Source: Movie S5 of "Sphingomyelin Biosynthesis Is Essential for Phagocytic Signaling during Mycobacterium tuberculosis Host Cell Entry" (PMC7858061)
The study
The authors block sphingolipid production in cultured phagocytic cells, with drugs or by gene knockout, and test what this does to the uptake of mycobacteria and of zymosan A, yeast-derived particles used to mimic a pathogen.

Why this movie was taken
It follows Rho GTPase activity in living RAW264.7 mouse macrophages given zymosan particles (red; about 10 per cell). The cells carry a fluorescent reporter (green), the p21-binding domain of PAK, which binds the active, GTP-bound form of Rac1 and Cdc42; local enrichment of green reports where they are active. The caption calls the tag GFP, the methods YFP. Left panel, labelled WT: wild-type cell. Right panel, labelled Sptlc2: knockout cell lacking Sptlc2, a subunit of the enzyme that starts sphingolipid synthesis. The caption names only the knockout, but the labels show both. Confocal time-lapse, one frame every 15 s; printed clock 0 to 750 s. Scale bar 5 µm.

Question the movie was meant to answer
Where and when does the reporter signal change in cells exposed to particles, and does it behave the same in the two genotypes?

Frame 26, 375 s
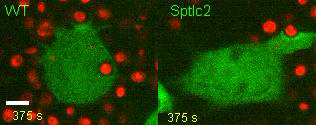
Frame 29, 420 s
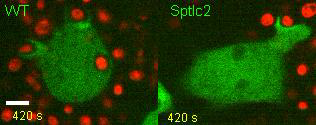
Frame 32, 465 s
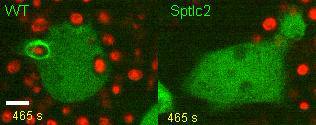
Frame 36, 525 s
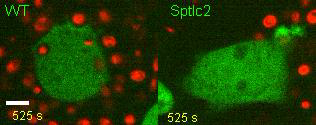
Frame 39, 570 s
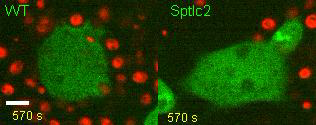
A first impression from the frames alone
Activity at the top contact alternates with the other cups, as if cups compete. Seen: reporter at the top contact rises at about 375-420 s and has largely faded by 450 s, as the side cup becomes a full ring. It rises again at 480-510 s as that ring fades. A short protrusion there at 585-600 s subsides while the lower-flank ring peaks at 615-630 s. The top cup advances only from 705 s, after the lower-flank ring has gone. At most one full ring is present in this plane at any time. Inference: contacts several micrometres apart may compete for a limiting resource, such as exchange factor, free Rac1/Cdc42, actin machinery or membrane. Established: competition for shared activators is a known feature of GTPase polarity circuits. The cytosolic reporter does not visibly drop when a ring forms, which argues against simple reporter depletion. With about three alternations in one cell, coincidence is possible.

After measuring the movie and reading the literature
Do cups on one macrophage take turns?
In one macrophage, a signalling patch at one particle dimmed during both of the two times that another particle was being ringed, but it also stayed dim for a while when no other ring was in view, so whether swallowing sites compete cannot be told from this movie.

The test that competition between cups needs, many cells in 3D with shuffled timing, cannot be run here. There is one wild-type cell with this reporter and two other rings.

Seen: in 2 of 2 rings the top contact is low at the ring's peak. Reporter under the top particle is raised at 375-420 s (1.34-1.57 times cytosol), falls to null at 435-450 s as the side cup becomes a ring, returns by 495 s (1.51), is low again around the flank ring, and rises strongly from 720 s. A cortical kymograph shows the first gap independently. The correlation with the other rings is -0.51, with nominal p 0.006-0.04 depending on the null, for a pattern picked after viewing. The top particle is sharp through the first dip and at 600-630 s, but loses focus at 645-660 s.

Also seen, and against competition: the second top pulse begins while the side ring is strong (465-480 s); top and flank contacts are raised together at 585 s; a top tip persists beside the flank ring; and at 510-555 s, with no other ring in the plane, the top contact does not advance. This window is suggestive only, since cups outside the plane or a delay could explain it. I do not use 675-705 s, because a central patch appears at 690-705 s and may be another contact out of plane.

My preferred reading, about 50%, is that contacts run largely on their own schedules. Thin arms flank the top particle at 405-450 s and withdraw by about 465 s (by eye), like a failed first attempt. Loss of Rac/Cdc42 activity from the base of a single cup is known with this probe (PMC4634337). Independence itself is inferred. Against it stand the two matched dips and the sharp fall at 420-435 s, so weak coupling keeps about 25%.

No other movie carries this reporter. In S7, one wild-type cell with a PIP3 probe keeps two sites bright together in 15 frames; the weaker dims partly, then recovers while the cup still grows (r = -0.52, p = 0.13). This argues against strict alternation for PIP3 in that cell and leaves weak coupling open. Probe in its cytosol also fell reversibly; here cytosol was flat through the side ring.

Fig. 5B shows this cell but marks only the side particle, and Fig. 5C averages single contacts. The passages read do not discuss timing between cups. Competition among Rho-GTPase sites is known in yeast (PMC8116050). What is left is the timing in one cell, cause untested.

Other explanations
1. Weak coupling between cups through shared activator, actin, membrane or tension, about 25%. For: r = -0.51, both bursts contribute; partial dimming in S7. Against: 510-555 s window, overlaps, recovery in S7 while the cup grows; one cell.
2. Plane and shape effects, about 20%. For: single plane; focus loss at 645-660 s; the cell changes shape as the side cup retracts; top signal may leave the plane. Against: the top particle stays sharp at 435-450 s and 600-630 s.
3. Probe depletion or display scaling, about 5%. For: in S7 cytosol falls 104 to 88 and recovers to 103 around the big cup. Against: here cytosol is flat through the side ring, and the measure is divided by cytosol.
Untested: a signal travelling along the cortex from the fading side ring to the top; frames 33-35 show faint cortical brightening between them, not measured.

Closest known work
Nearest opened: PMC4634337 (passages). Same: PAK(PBD)-YFP in macrophages including RAW264.7; Rac/Cdc42 activity leaves the cup base as engulfment proceeds; components may be exhausted and recycled within a large cup. Different: within one cup, IgG beads; little exhaustion expected for small particles. Left as new: only the relative timing between separate contacts, in one cell.
PMC8116050 (passages): Rho-GTPase sites compete in yeast, with coexistence near saturation; no phagocytosis.
PMC5154761 (passages): Dictyostelium cups form from self-organising Ras/PIP3 patches; macropinocytic cups split, close or regress; not competition between particle cups.
PMC5916526 (not opened, search opening only): theory of competition or coexistence of Rho-GTPase clusters.
Searches found no direct report of cup-cup competition; they cover titles and abstracts of open papers only.

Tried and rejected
The ring-style annulus under-read the top contact, which covers only the particle's lower side; replaced by a lower-sector measure. Particle defocus rejected for the first dip, kept as a contributor at 645-660 s. Frame repeats rejected. Cytosolic depletion rejected for the side ring. Automatic counting of actin patches in S2 failed because the whole cortex is bright, so S2 was judged by eye. 'At most one full ring' dropped as evidence: two complete rings, each about two frames long, would rarely coincide by chance. The 675-705 s window dropped as evidence against competition because of the central patch at 690-705 s.

